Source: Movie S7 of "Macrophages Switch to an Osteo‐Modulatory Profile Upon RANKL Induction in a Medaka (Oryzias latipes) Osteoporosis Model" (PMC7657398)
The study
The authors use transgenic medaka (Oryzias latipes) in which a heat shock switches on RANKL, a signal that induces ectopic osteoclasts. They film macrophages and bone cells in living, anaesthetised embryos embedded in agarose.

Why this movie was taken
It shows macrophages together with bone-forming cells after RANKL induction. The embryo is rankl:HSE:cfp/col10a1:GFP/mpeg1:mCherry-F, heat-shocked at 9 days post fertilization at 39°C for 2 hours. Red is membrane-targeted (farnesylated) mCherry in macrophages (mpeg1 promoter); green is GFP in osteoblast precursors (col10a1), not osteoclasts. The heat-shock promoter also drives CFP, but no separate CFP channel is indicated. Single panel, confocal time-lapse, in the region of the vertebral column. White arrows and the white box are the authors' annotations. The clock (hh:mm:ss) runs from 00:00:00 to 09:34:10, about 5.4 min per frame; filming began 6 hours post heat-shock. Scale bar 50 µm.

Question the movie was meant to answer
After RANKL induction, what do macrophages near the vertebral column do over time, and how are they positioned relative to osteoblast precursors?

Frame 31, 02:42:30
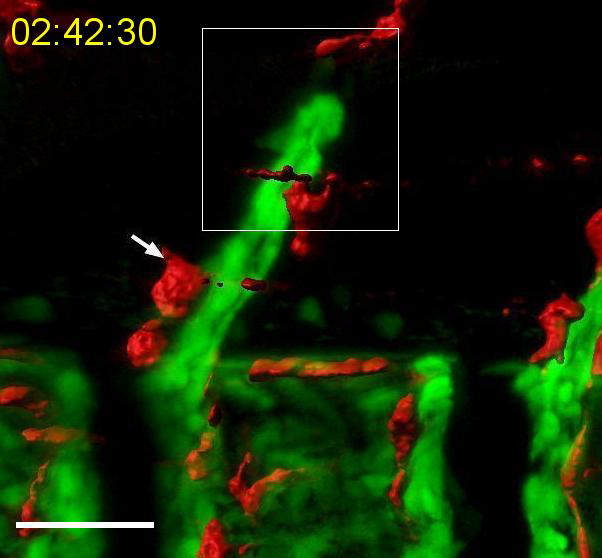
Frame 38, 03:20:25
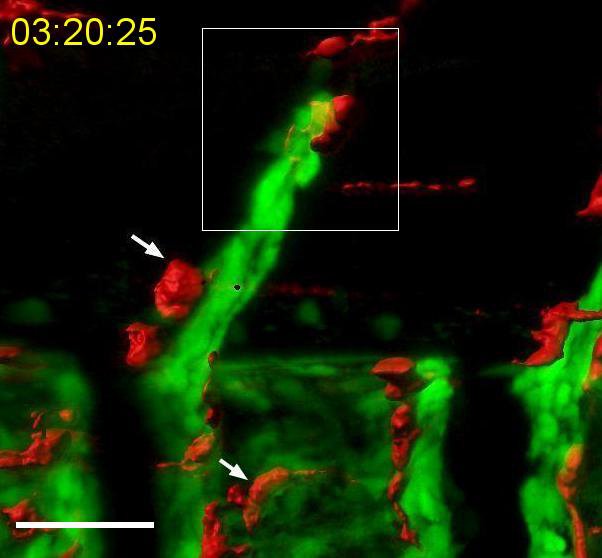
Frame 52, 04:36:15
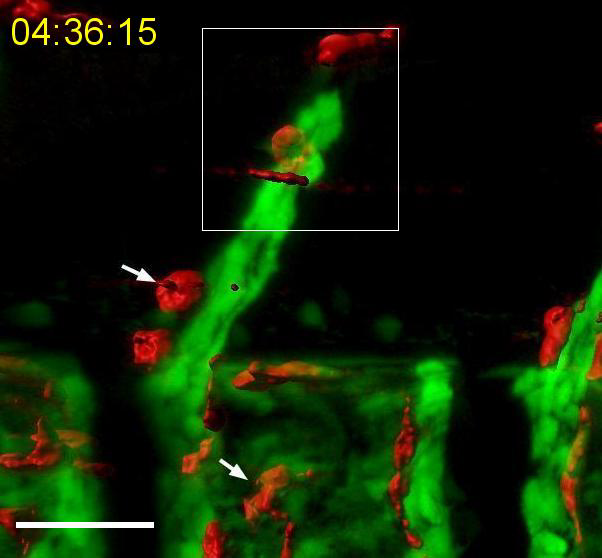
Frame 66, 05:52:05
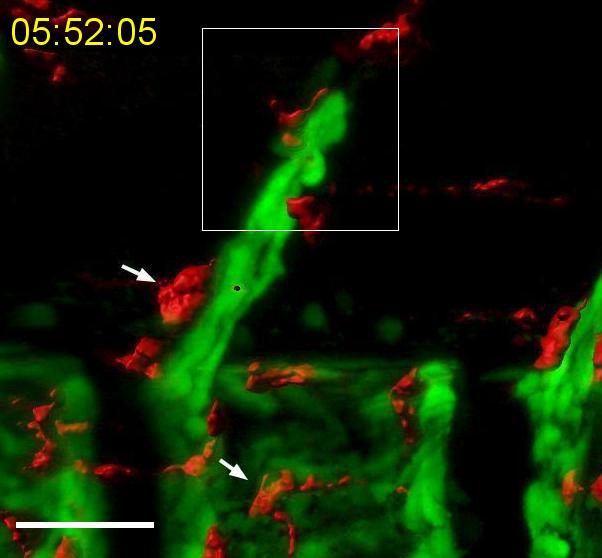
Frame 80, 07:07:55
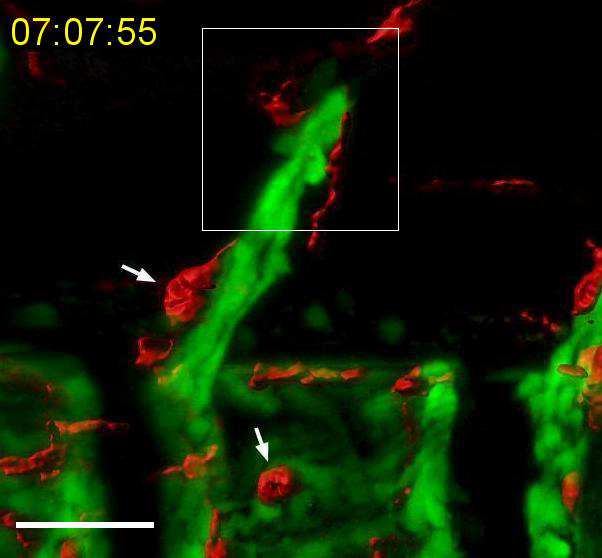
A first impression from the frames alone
Two macrophages on the same arch round up and split almost in step. Seen: both cells compact between about 04:20 and 04:36. At 04:52 the arch-base cell is two lobes joined by a waist while the tip cell has become two bodies; both have re-spread by 05:08. Established: adherent cells usually round before mitosis and a furrow follows. Inference: the shared timing could reflect cell-cycle entry released together, perhaps by RANKL or recovery from the heat shock, about 10.5 h after it. The authors' arrows and box follow these cells, so they probably noticed the splitting; the near-synchrony is the less expected part. Chance remains possible with one pair, and the tip event is the weaker of the two.

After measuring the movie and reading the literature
Two macrophages split together, probably by chance
After a bone-loss signal was switched on in one fish embryo, two immune cells on the same bone arch appear to divide within minutes of each other, but the authors already reported dividing macrophages in this movie, a third cell divides more than two hours later, and one such pair is too little to tell shared timing from chance.

The tests that would settle shared timing cannot be run here: there is no nuclear marker, no single optical planes, and no sibling movies with and without rankl or heat in which divisions can be counted. What follows is one embryo with three followed events.

Macrophages on the bone of this RANKL-induced medaka embryo appear to divide on camera. The cell at the base of the neural arch loses about a third of its projected area, becomes a smooth ball, pinches into two lobes at frames 54-55, and has largely spread again by frame 58. A dark streak artefact crosses it at frame 54, but the waist is plain at frame 55 where the streak has moved off. Rounding, furrowing and re-spreading in about 50 minutes is the established look of mitosis; that it is mitosis is inferred.

The tip cell is weaker. One macrophage crawls onto the tip, looks like a round ring at frames 52-54, and is two bodies at frame 55; later one cell is left and another right. Division is the likeliest reading, but green bone overlaps it, the streak abuts it, and separate patches are visible before the supposed split.

If both divide, they do so one frame apart, about 10.8 h after heat shock. A third arrowed macrophage, on the vertebral body, splits at frame 81, about 2.4 h later. So the close pair is 2 of 3 events, and the 2 clear events are far apart. In Movie S2, two clear divisions occur at about 5.5 and 10.3 h. Three random times in this film give a pair within one frame in 5.5% of trials, within two frames in 10.8%; five give 17.5% and 32.4%. The pair was noticed before it was tested. Two results lean the other way: the S2 division at 10.3 h, and an ambiguous S1 split near 10.3 h, lie close to the pair. The detector missed the tip cell, so the counts are lower limits and neither support nor exclude a loose wave.

The base-cell daughters stay as one mass for about 4 h and part along a thin bridge. Incomplete cytokinesis after RANKL is known in mouse cultures (PMC4751386), but touching sisters explain the picture equally well.

The source paper already reports the division: its text cites Movie S7 for proliferation around the vertebral column, and the legend says the arrows show macrophage multiplication. What is left is a timing coincidence of one well-seen and one poorly seen event, with its cause untested.

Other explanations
1. Shared release into division by RANKL or heat-shock recovery (about 6%; the remaining 9% is left as undecided local or sister-cell effects). For: 2 of 3 S7 events one frame apart; S2 division at 10.3 h and ambiguous S1 split at about 10.3 h; RANKL transiently promotes cycling of mouse precursors (PMC4751386); heat shock delays mitosis in HeLa cells (PMC7216065). Against: clear divisions at 5.5 h (S2) and 13.2 h (S7).
2. Tip event is not a division but overlapping cells or lobes of one cell around the arch (about 25%; a separate question, and it would leave no pair at all). For: separate patches at frames 50-51, streak and green overlap, incomplete ball. Against: one cell tracked in, two diverging bodies out.
3. Delayed or failed abscission at the arch base (about 15% for a real cytoplasmic link; also a separate question, 1 cell). For: one mass for about 4 h, thin bridge at frames 93-97. Against: touching sisters look the same in a projection; the vertebral-body daughters part within about 4 frames.
4. Rendering artefact for the base furrow (under 3%): clear at frame 55, away from the dark streak.

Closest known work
PMC7657398 (source, opened): same movie, same divisions, labelled multiplication; left over are only the timing of one pair and the probable tip split. PMC4751386 (opened, passages): nearest outside paper. RANKL transiently promotes cell-cycle progression and shortens doubling time of mouse bone-marrow monocytes in vitro, with some incomplete cytokinesis that is later completed; differs in being cultured Fucci cells with the S/G2/M rise at 24 h, and the passages read do not report neighbours dividing together. PMC5000689 (opened, passages): synchronised G0-G1 arrest by M-CSF withdrawal favours osteoclast formation; arrest, not mitosis. PMC7216065 (opened, passages): heat shock delays HeLa cells in prometaphase for 3 h and raises G2/M at 12 h; different cells, 42 °C. Searches 16-18, 30, 31, 37 and 38 gave no report of synchronous macrophage division in fish in titles and openings.

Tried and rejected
First round-then-split detector: found the S7 base cell, missed the vertebral-body and tip cells. Looser detector: found base and vertebral-body cells, missed the occluded tip cell, and gave 8 S7 hits of which only those 2 are accepted here; 62 S2 hits, of which the top 30 were viewed. Its failure to find more therefore does not show absence, and no clustering test across movies was attempted. Not counted: S1 frame 72-73 (ambiguous surface rendering; would fall at about 10.3 h and so favour a wave); an S2 candidate at frames 54-57 (about 9 h); the early arrowed separation at lower left of S7 (frames 17-28), which shows no rounding. Times for S1 and S2 use the legends' start at 2 h after heat shock. Splicing and bleaching: frame-to-frame differences are even and red area declines slowly, unlike the sudden shrink and recovery of the base cell.

